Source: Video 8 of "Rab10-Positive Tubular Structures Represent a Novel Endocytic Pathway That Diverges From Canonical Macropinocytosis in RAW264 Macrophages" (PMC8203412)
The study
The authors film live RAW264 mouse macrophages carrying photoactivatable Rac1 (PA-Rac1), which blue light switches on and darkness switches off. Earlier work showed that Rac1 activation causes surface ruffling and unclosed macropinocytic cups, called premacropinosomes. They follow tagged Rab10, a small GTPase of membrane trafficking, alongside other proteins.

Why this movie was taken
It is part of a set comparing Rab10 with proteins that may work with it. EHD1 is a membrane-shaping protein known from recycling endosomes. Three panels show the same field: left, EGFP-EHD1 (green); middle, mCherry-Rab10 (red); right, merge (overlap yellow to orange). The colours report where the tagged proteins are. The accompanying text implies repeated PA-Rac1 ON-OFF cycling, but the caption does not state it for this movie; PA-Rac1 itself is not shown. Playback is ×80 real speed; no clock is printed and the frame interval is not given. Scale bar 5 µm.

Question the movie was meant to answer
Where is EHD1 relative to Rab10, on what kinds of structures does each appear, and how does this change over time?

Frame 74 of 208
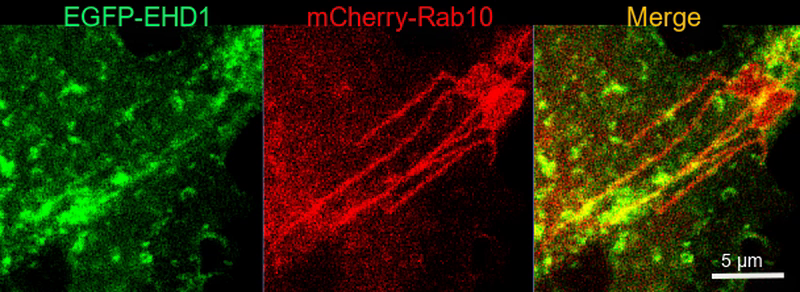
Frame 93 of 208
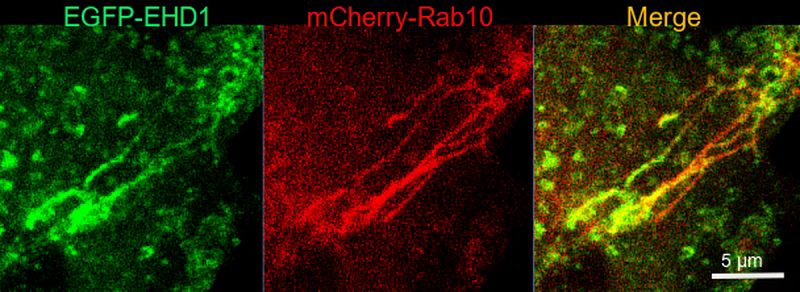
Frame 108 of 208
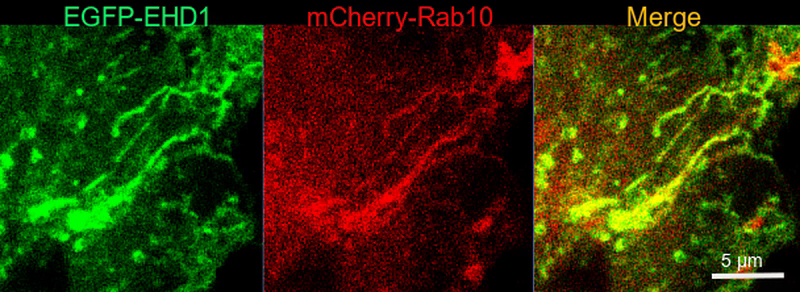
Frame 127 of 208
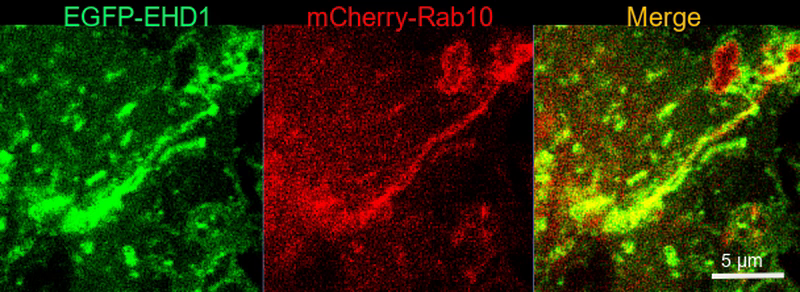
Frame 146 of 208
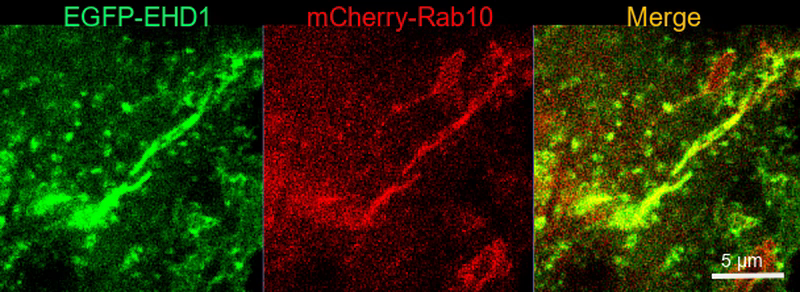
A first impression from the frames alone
Tubules that keep Rab10 survive longest; those that become EHD1-rich and Rab10-poor break first. Seen: the second tubule, uppermost tubule and lower branch lose most Rab10 between about 93 and 127 and are fragmented or shortened by 112-147. The main tubule keeps Rab10 alongside strong EHD1 for much longer and divides only at 176-187, as its Rab10 weakens. EHD1 is strong on both classes, so Rab10 loss, or the EHD1/Rab10 ratio, may predict breakup better than EHD1 presence. Inference: Rab10 may protect tubules from scission, as suggested for Rab10 removal at Salmonella entry sites (PMC8339009). Caveats: few tubules, bleaching, and pieces that still carry some Rab10 at the main cut.

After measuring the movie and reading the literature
Rab10 level did not predict which tubules broke
In one macrophage, the balance on five of five traced membrane tubules shifted from Rab10 towards EHD1, but two tubules stayed whole with as little Rab10 as two others had when they broke, so the idea that keeping Rab10 keeps a tubule intact is not supported by this movie.

The tests this claim most needs cannot be run here: no membrane dye, no unsaturated EHD1, no Rab10 manipulation, one cell, and no other opened movie shows EHD1. The prediction that could be checked came out against it.

After Rac1 is switched off, open macropinocytic cups send Rab10-coated tubules inward. The first reader proposed that tubules keeping Rab10 survive longest and those turning EHD1-rich and Rab10-poor break first. The movie has 56 distinct images, and a green brightness step between frames 73 and 74 limits EHD1 comparisons to later frames.

What is seen: the Rab10/EHD1 ratio falls in five of five tubules. Relative to cytoplasm, Rab10 falls clearly in three, not significantly in the lower branch, and rises on the main strand. The main strand's long life and high Rab10 are thus confirmed, for one tubule.

Prediction: the second tubule broke at normalised Rab10 0.80 and ratio 0.60, the upper one at 0.68 and 0.42. A later tubule stayed whole for eight images at 0.77 and 0.44, and the lower branch for five at 0.64 and 0.40. Given the errors, broken and whole thin tubules are not separable by Rab10. The main strand parted at frames 175-182 without prior overall Rab10 decline. Against my reading, it has twice the Rab10 of the rest, and the later tubule did divide after losing still more Rab10. Continuity was judged by eye because my automatic score missed visible breaks.

The main strand forms where several tubules run together and is brighter in both channels. Bundling could explain its survival, but this is inferred and untested. It already shows a lower discontinuity at frames 145-148.

One lead remains. At the main cut Rab10 almost vanishes one to two images before EHD1. Such dips preceded EHD1 gaps in 8 of 19 cases, or 6 of 10 merged sites, against 95 of 463 controls, but EHD1 is clipped there, merging favours hits, and most sites are not confirmed cuts.

The paper reports colocalization only (Fig 5; text). The nearest published result is Rab10 limiting scission at Salmonella entry sites; worm RAB-10 maintains tubules while EHBP-1 also drives fission, and EHD1 cuts tubes in vitro. New here is only a description of the ratio shift in five tubules of one cell.

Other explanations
1) Rab10 retention protects whole tubules (first reader), about 12%. For: T3, 1 of 5, most Rab10 and longest life; T5 divides after further Rab10 loss. Against: T4 and T5, 2 of 5; T3 cut while overall Rab10 was 89-105 with no prior decline.
2) Local Rab10 loss marks the cut, about 13%. For: T3 upper cut, Rab10 0.06 and 0.17 of flank at f175 and f178 while EHD1 is 0.73 and 0.68. Rab10-only dips were followed by an EHD1 gap in 8 of 19 evaluable cases, or 6 of 10 merged sites, against 95 of 463 control positions (Fisher p 0.04 and 0.008). Against: merging counts a hit if any dip at the site hits, and controls were not merged, so the smaller p is optimistic; only 2 of the 10 sites are the cuts I identified by eye as T2 and upper T3, and the T2 dip is in the image where EHD1 is already gapped; 34-57% of T3 EHD1 core pixels are clipped; the T2 site dipped to 0.26 at f85 and recovered.
3) Bleaching: cytoplasmic red moves 54-84 and falls about a quarter from f107 to f137, yet T1, T2, T5 losses persist after normalising. Focus drift remains possible.
4) Green gain step at frame 74: explains the abrupt change there, not the later rise.
5) EHD1 load alone drives cutting: T3 and T5 carry the most EHD1 and are not first to go; clipping limits this.

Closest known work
Nearest: PMC8339009 (opened, passages read): Rab10 and its effectors limit plasma-membrane scission at Salmonella entry sites, and Rab10 removal promotes it. Same: link between Rab10 loss and scission. Differs: infection, manipulated Rab10, no EHD1 timing. Left as new: only the descriptive ratio shift in 5 tubules and an unproven local-dip lead.
PMC7239482 (opened): worm RAB-10/EHBP-1 maintain tubules, RAB-10 acts upstream of RME-1/EHD1, yet EHBP-1 also drives fission via SID-3 and dynamin.
PMC6281616 (opened): EHD1 bulges tubes and thins intervals until they cut, in vitro.
PMC4214196 (opened): GRAF1/EHD1 vesiculate tubular recycling endosomes.
PMC7511005, PMC7948492, PMC11760598: abstracts only.

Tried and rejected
Automatic continuity score: failed on visible breaks, so breaks are by eye. Rab10 amount or ratio as a whole-tubule threshold: rejected on T4, T5 and T3. Outer-flank profile to avoid clipping: too noisy. EHD1 across frame 74: rejected, gain step. T3 before f100 mixes strands. My own earlier wording that cytoplasmic red is steady, that T4 clearly loses Rab10, and that every tubule begins EHD1-poor was too strong: red varies 54-84, T4's loss is p 0.2 after normalising, and births of T1-T4 precede the usable green range.

